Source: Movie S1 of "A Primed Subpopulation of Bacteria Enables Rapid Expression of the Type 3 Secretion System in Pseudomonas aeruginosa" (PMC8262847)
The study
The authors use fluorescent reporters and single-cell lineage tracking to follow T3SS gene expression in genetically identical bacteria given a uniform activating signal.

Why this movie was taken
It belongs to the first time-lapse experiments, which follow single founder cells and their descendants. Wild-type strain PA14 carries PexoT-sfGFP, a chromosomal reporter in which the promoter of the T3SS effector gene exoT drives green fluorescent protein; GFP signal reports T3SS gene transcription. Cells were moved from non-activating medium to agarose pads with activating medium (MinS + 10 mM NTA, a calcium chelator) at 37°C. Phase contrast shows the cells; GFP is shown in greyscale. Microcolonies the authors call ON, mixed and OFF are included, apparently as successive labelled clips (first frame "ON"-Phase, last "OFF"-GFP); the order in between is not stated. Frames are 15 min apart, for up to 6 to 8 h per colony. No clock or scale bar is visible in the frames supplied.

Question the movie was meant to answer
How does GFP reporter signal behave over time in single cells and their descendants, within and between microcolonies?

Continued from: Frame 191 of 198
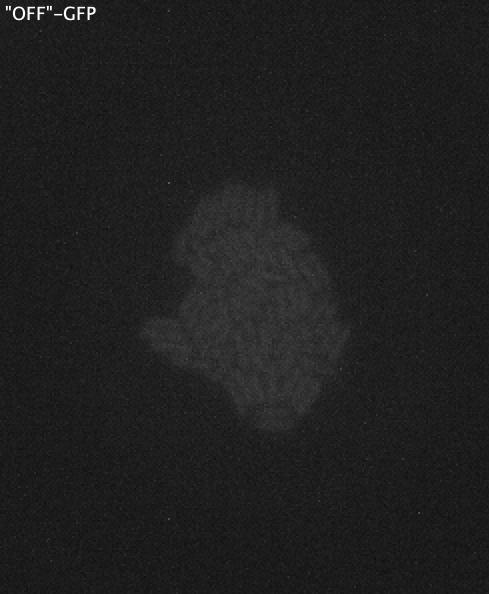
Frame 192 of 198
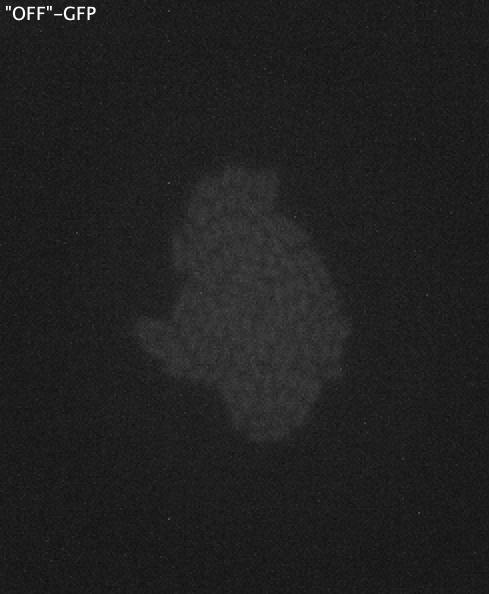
The OFF lineage stays silent for another 15 min while it keeps growing. Its footprint expands by roughly 15%, about what a 65-70 min doubling predicts, and the whole family, including the thin side lobe, holds the same faint, even glow. Because new cell volume is added without visible dimming, the weak signal is still being renewed at about the pace of dilution, as steady leak or autofluorescence would do. No rod emerges like the late, intermediate cells of the mixed clone, although one step this short could miss an activation whose sfGFP has not yet matured. Individual rods look less distinct, probably through softer focus or crowding rather than any change in expression.

My last note leaned too far toward a low-ExsA state inherited from the mother: the mixed clone's neighbour was also dark, so if OFF is a common outcome, two sisters failing independently would not be surprising.

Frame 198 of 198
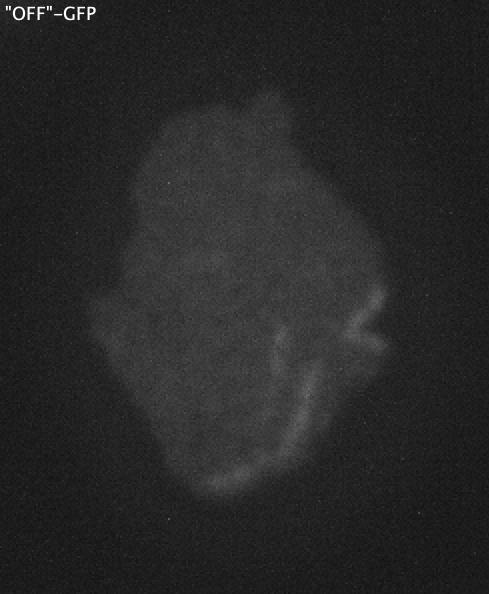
A few descendants in the OFF lineage now switch on exoT transcription, so silence here is stable but reversible. From about 7 to 7.25 h, rods along one flank and beside a nearby rim notch rise above the family's even glow. They brighten through 8 h despite growth, and a fainter interior file emerges from about 7.5 h. Stacking would not readily pick out such narrow files while the crowded interior stays dim, so new sfGFP synthesis is likelier.

Each file probably holds close kin of a cell in which free ExsA crossed the feedback threshold a division or so earlier, since sfGFP must accumulate and mature before it shows. The separate sites could be independent switches or one branch split by growth; rim conditions might also help, though the interior file argues against rim alone.

Most relatives remain near background as the footprint more than doubles, so activation is rare and not obviously contagious. It resembles the late switching seen from 5.25 h in the mixed clone's dim branch, so OFF is not a fixed fate: descendants of silent cells apparently keep a chance of activating.

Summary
*P. aeruginosa* couples T3SS transcription to secretion. From other work, low calcium opens the channel, ExsE leaves, and ExsC captures ExsD, freeing ExsA to activate exoT and its own operon; some cells already make ExsA before the signal and respond at once (PMC13251382). This movie reads only exoT promoter output; ExsA feedback as the switch is inferred.

All three founders glowed equally faintly, and all lineages grew for 8 h without clear lysis. The ON founder's descendants were all clearly transcribing exoT by 2 h and brightened through later generations, outpacing dilution, until display saturation hid the interior. In the mixed clone, the founding sisters' branches diverged at about 1.25 h. One kept the active state; the other stayed dim until about 5.25 h, when one of its cells switched on and passed the state to its daughters, followed by others at several places. The OFF clone stayed near baseline until about 7 h, when a few files of rods rose above it. Activation therefore appears heritable, while silence is heritable but reversible; no active cell was seen to switch off.

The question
Partly answered. Within a lineage, signal rises over generations or stays near background, and relatives usually share a state: uniformly active in ON (frames 34-66), split from about frame 105 in mixed with late switching in the dim branch (about 121-132), and silent in OFF (166-193) until rare late activation (about 194-198). Between clones, the same genotype and medium give different outcomes. The silent clone grew at least as fast as the others, so poor viability does not explain silence. Its faint glow, and the slow rise of that glow with crowding, closely match a companion movie that appears to be the calcium-containing control, so both are probably baseline rather than induction.

Three selected colonies cannot give frequencies or switching rates. Crowding and saturation limit late measurements. Background and noise match between the GFP clips, so display scaling is probably shared. The movie does not test the mechanism.

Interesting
1. Dim cells switch on late, at separate places, in both the mixed and OFF clones. In the mixed clone two groups of late cells apparently trace to sisters that separated at 4.5 h, before either showed signal, so close kin may share a hidden readiness, perhaps ExsA. I am confident that late activation occurs, less so of how many events there were or of the kinship link. Backward tracking with an ExsA reporter would test it; constant-medium microfluidics would test whether local conditions contribute.

2. Dimmer active-branch cells at one end and paired differences in the detached chain suggest graded output, possibly inherited, within the active state. Confidence is moderate, because neighbours' light could mimic it. Unsaturated single-cell measurements and sister-cousin correlations would separate stable levels from delayed activation.

3. The OFF clone expanded about 47-fold in 6.25 h, against 33- to 34-fold for ON and mixed, roughly a 65 rather than 72 min doubling, and active cells fell to slightly under half of the mixed family. Both fit the growth cost reported elsewhere (PMC13251382). Confidence is low to moderate with one colony each. Measuring elongation rate against reporter level before crowding, with a T3SS-deficient mutant alongside, would test it.

